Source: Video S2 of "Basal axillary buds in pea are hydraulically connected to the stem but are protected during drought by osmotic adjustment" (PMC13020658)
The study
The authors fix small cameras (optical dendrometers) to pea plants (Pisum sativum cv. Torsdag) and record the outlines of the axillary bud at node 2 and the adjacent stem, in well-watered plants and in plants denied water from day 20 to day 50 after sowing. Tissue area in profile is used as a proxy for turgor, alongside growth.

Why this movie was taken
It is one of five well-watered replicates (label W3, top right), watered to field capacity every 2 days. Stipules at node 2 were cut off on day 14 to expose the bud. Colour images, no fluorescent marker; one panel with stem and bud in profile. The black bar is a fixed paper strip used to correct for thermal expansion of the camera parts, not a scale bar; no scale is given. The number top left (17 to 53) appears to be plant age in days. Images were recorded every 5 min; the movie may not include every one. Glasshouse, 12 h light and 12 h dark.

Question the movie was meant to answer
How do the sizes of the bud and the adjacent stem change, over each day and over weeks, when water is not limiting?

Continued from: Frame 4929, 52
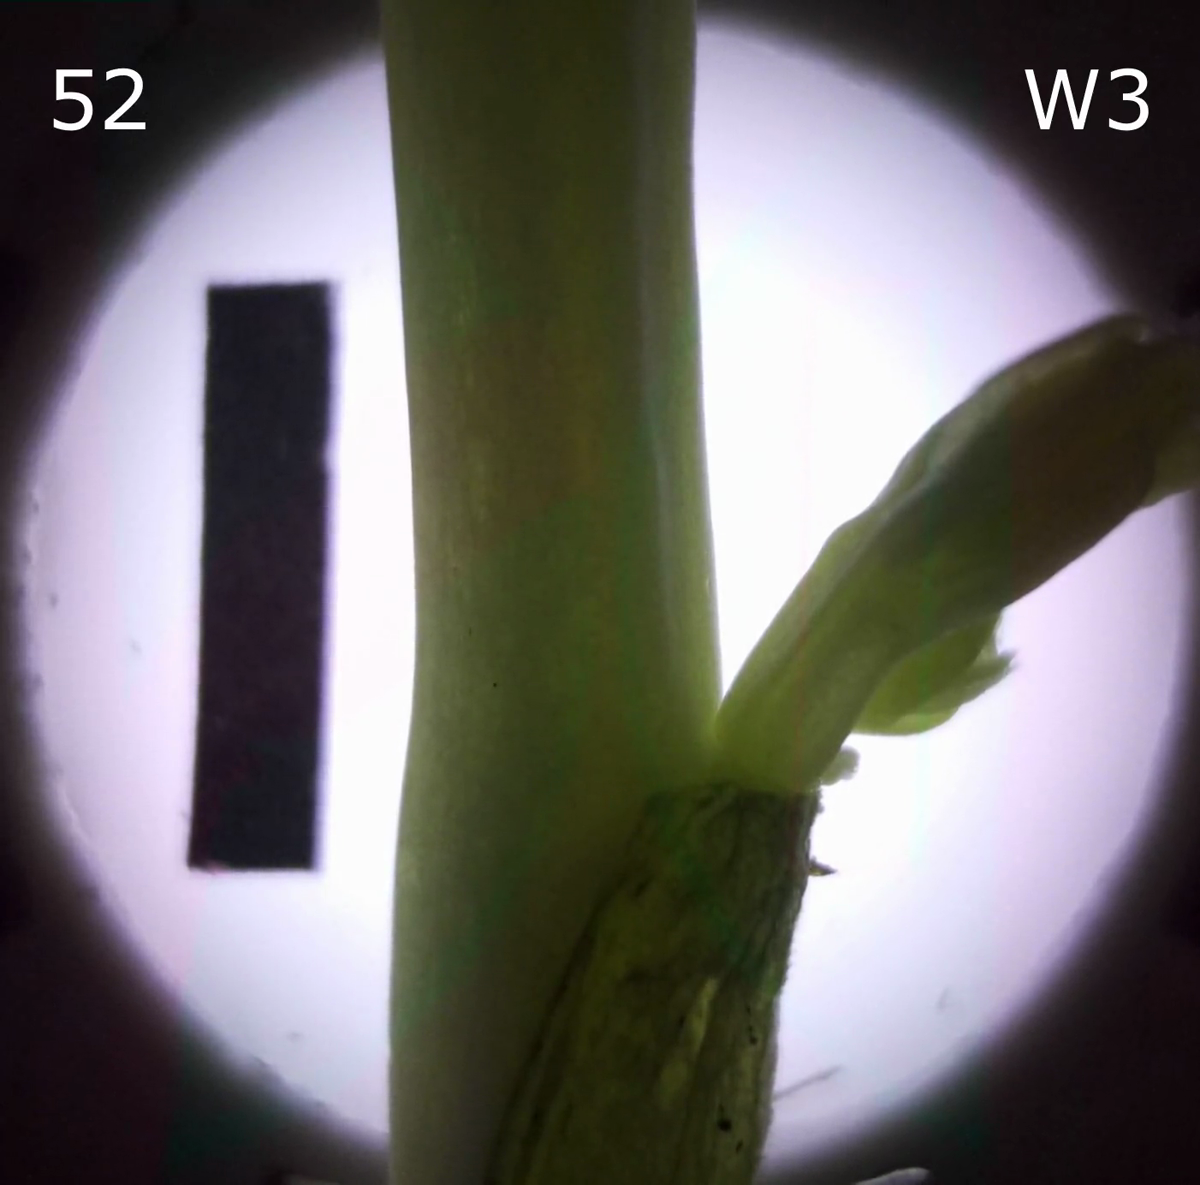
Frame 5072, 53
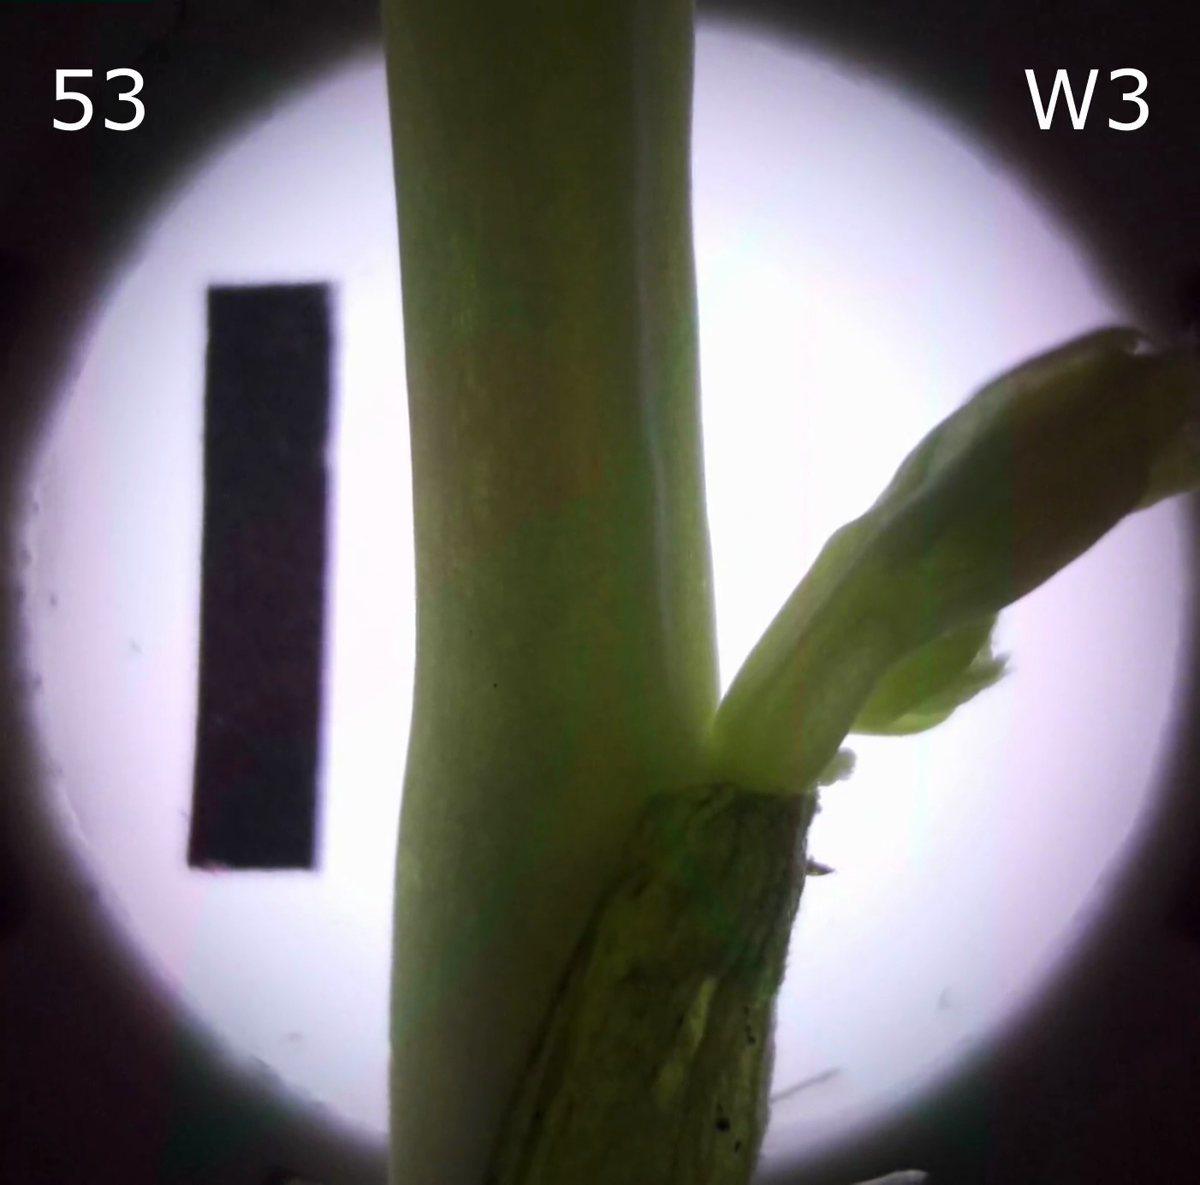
The leaves and stem lose more water on day 53 than on any earlier day filmed since the plateau began, then partly refill. The wrapped leaves hold steady until mid-morning, then their upper edge sinks fastest toward mid-afternoon, leaving them about 5–6% thinner than that night, while their lower edge and the pale base move little. About half of this is regained by the end of the day. The stem shrinks at the same time, by about 1% as seen or nearly 2% if scaled to the reference strip; how much it recovers depends on that scaling.

Leaf and stem shrinking together in the afternoon makes water movement a better explanation than ageing or leaf movement alone: transpiration probably outran root supply, and cells refilled as demand fell. The dip extends the run of deeper dips on alternate days. Two other well-watered plants filmed in the study also shrink most that day, so hot, dry air or late watering shared by all of them is a likely cause, though neither is shown.

The toothed leaf keeps its shape, and the stem remains more than a third wider than on day 17, as expected after irreversible growth. Much of the bud lies outside the field, so its overall growth remains unknown.

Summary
Node 2 joins a water-conducting stem to an axillary bud. Turgor reversibly swells both tissues; lasting growth also requires cell walls to yield. Removing the stipules may have helped trigger the bud's first burst on day 17, when it lengthened by about 60%. It then paused through day 22 and grew in small steps, chiefly one on day 24, reaching roughly 1.8 times its starting length by day 26. From about day 28 it accelerated, broadened and opened; by day 34 it was at least 2.5 times its first length and left the field. Visible growth slowed after day 36 and nearly ceased by day 48, with no clear internode. The stem gained only about 4% by day 26, then thickened strongly to about day 43, ending some 36–38% wider. The reference strip cycled by about 1% in width each day but showed no lasting change. Both tissues kept their gains, which indicates irreversible growth. From about day 44 the outer leaves sank and thinned each afternoon and recovered at night, most deeply on alternate days and on day 53, when the stem shrank too. Weakened inhibition or better sugar supply may have released the bud, but neither was measured.

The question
The movie answers this well over weeks and partly over days. Over weeks, with ample water, bud and stem enlarge lastingly, most strongly between about days 28 and 38, then plateau. Days 17, 26, 34 and 43 show the gain; days 43 and 53 show the stem plateau. The bud's final size is unknown because its tip leaves the field from day 34.

Over each day, the stem's reversible change is small: about 0.3% as seen, or about 0.8% if scaled to the strip's width, narrower in the light and wider in the dark. That scaling is uncertain because the strip's length does not follow the same rhythm. Light and dark are inferred from the strip's daily shift. While the tip is in view, to day 30, roughly 70% of the bud's lengthening falls in the light half. The wrapped leaves show reversible thinning only late, usually 1–3% and 5–6% on day 53. In droughted plant D1 the stem swings by about 2.5% a day late in drought and loses about 18% of its peak width before rewatering, so well-watered W3 is buffered by comparison.

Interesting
First, the bud grew, paused while plump, then grew again. Its inhibition may be adjustable rather than simply on or off. In decapitated plants of this cultivar, strigolactone restrains buds mainly after their first release (PMC10231355), which would fit. I am confident of the sequence, not the cause; stipule removal at different ages, with auxin, sugar and dormancy-gene measurements, could test it.

Second, the main stem thickened during the bud's second growth phase, and the stump beneath widened too, its surface splitting lengthwise, although an earlier note suggested it was drying. Bud leaves may supply auxin or sugars that promote vascular growth, or shared plant vigour may drive everything. The timing is clear, the link speculative. Removing the bud and sectioning stem and stump would test this.

Third, late dips in leaf and stem were deeper on days 45, 47, 49 and 53 than on the days between, the same spacing as the two-day watering, and other well-watered plants share several of them. Even plants watered to field capacity may run slightly short on the second day once they are large. Alternating weather is possible; pot weights and glasshouse humidity records, or daily watering, would decide. The pale lengthwise band in the stem at this stage is not a new sign of damage, since a similar band runs along the bud side from day 17.

